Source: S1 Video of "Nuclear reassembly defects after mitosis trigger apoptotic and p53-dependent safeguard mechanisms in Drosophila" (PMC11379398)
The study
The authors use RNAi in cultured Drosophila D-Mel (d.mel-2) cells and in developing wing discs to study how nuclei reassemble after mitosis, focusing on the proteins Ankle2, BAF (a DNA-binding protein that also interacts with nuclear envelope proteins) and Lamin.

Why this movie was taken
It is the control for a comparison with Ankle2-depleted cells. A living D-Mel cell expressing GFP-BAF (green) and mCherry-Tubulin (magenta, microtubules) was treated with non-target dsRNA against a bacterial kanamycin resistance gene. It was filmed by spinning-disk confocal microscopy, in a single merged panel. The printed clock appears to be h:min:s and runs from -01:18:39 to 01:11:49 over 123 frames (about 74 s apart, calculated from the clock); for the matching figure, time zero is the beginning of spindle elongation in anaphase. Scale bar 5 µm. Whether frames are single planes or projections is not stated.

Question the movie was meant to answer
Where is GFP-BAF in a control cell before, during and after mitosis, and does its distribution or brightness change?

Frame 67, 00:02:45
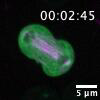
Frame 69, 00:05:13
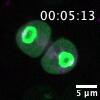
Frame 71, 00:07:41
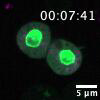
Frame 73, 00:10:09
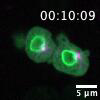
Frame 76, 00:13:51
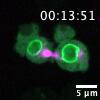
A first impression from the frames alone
Reforming nuclei take up excess BAF, then return much of it to the cytoplasm within minutes. Seen: GFP-BAF forms an intense shell at 00:05:13 and fills most of each nucleus at 00:06:27, while cytoplasmic BAF drops below half. By 00:10:09 the interior is dim, the rim remains and the cytoplasm has recovered. Both daughters do this together, and cytoplasmic tubulin stays steady, so BAF itself probably moves. Known: dephosphorylation by PP2A with Ankle2 lets BAF rebind DNA. Inference: phosphatase activity may briefly exceed NHK-1 activity, or newly exposed chromatin may offer extra binding sites until compaction, import or kinase activity resets the balance. The background mentions a return of BAF but not a transient excess.

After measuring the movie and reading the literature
New nuclei briefly soak up most free BAF
In one filmed fly cell, as the two new nuclei re-formed after division, the DNA-binding protein BAF rushed into them and drained from the cytoplasm for a few minutes, then left the nuclear interiors while the cytoplasm refilled; the paper already plots the nuclear half of this.

What could not be tested comes first. There is no second control GFP-BAF movie, no DNA marker here, and no kinase, phosphatase or photobleaching experiment, so the cause of BAF's release is open, and the counts are two of two daughters from one division.

When a cell leaves mitosis, BAF must return from the cytoplasm to the chromosomes, where it helps hold them together and gathers lamin and envelope proteins. The first reader noticed that the return overshoots: BAF floods the new nuclei and then partly leaves.

The pixels support this. Cytoplasmic GFP-BAF falls from 110 at 3:59 to 40 at 6:27 and climbs to 81 by 10:09, near its interphase level. In a matched shell of cytoplasm, green goes 103, 43, 82 while tubulin stays at 26-28. Both daughters and all measurable quadrants agree. Each nucleus shows a shell, then fills, then its centre dims while the rim stays.

Some measurements limit the reading. The nuclear peak is clipped. A rough spherical balance leaves about a fifth of the signal unaccounted for after release. My first tubulin comparison fell at the same step as the first green fall, because that mask included the spindle; the matched mask is flat over that step, though tubulin was higher one frame earlier.

In the one Ankle2-depleted movie, the same measurement that jumps from 1.5 to 6.0 in the control stays between 1.56 and 1.87, as expected if the bright phase needs BAF dephosphorylation. Supplementary Fig S1B shows one more wild-type cell, bright at 6 min and faded at 9 min.

The nuclear half is already in the paper. The text describes strong telophase enrichment followed by restriction to the periphery, and Fig 1F plots 15 control cells rising to about 2.8 at 7 min and falling to about 1.7 by 16-24 min, more slowly than this cell. Fig 1E shows the dark, then refilled, cytoplasm without comment. Fig 2 and S2 concern Lamin and histone. A related paper reports transient telophase recruitment of a BAF-binding Otefin fragment. The 2018 PP2A-Tws study could not be read.

So BAF itself moves, as the reader said. Re-phosphorylation by NHK-1, loss of binding sites as the nucleus matures, and relaxation of pMT-expressed protein all remain possible. Non-phosphorylatable BAF still looks nuclear at 9 min, a weak hint from single cells with unmatched contrast.

Verdict: a real event, largely already plotted. What remains is the cytoplasmic drain and refill, in one division, and the untested release step.

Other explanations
1) Focus change: 4%. The plane wanders (midbody appears only from frame 76) and the balance fails to close after release, which allows some focus contribution; but green falls and recovers while red in the same shell is flat, in both daughters and all quadrants. Fig 1E, which looks like the same cell in another plane or projection (inference), also shows dark cytoplasm at 4.9-6.1 min and refilled cytoplasm at 12.3 min. 2) Lamp or contrast change: 2%. Green-only, and nuclei brighten while cytoplasm dims in the same frame; the neighbour is too dim to settle it alone. 3) Bleaching: cannot give recovery; may explain part of the missing fifth. 4) Clipping: real; it hides the peak and makes the filled nucleus look uniform, but the cytoplasm is unclipped. 5) Overexpression shapes the size of the effect: about 25%, not excluded. GFP-BAF comes from a pMT plasmid and Fig 1F has a very wide SD.

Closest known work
Nearest: PMC11379398 (opened, the source): the same transient nuclear rise and fall is plotted for 15 cells in Fig 1F. Left as new: only the cytoplasmic drain and refill measured against tubulin, in one division. PMC10353892 (opened, passages): in D-Mel cells an Otefin fragment lacking its membrane domain is 'transiently recruited to segregated chromosomes' in telophase, attributed to BAF recruited 'with a similar timing'; same event through a partner, no cytoplasm. PMC11835388 (opened, passages): RFP-BAF moves to chromatin after anaphase in embryos and is quantified at the inner core; concerns recruitment. PMC7438335 (opened, passages): bulk BAF is cytoplasmic in mitosis and reassociates in telophase. The 2018 Drosophila PP2A-Tws paper was not read (my guessed id was not in the collection) and may contain the same curve.

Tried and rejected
Rejected after measurement: contrast change, focus as the main cause, one-daughter effect, repeated frames. The nuclear mask failed at frames 67-68 (faint shells), so no nuclear value is given there. Total green in the section dropped at frame 70; clipping and thresholding explain it, so it was not used as biology. Mass balance is approximate and fails after release. First red comparison before frame 69 used an unmatched mask and was replaced by the matched shell. Fig 1F is slower than this cell, so I do not generalise the 9-10 min release time. Figure panels could not be measured numerically.

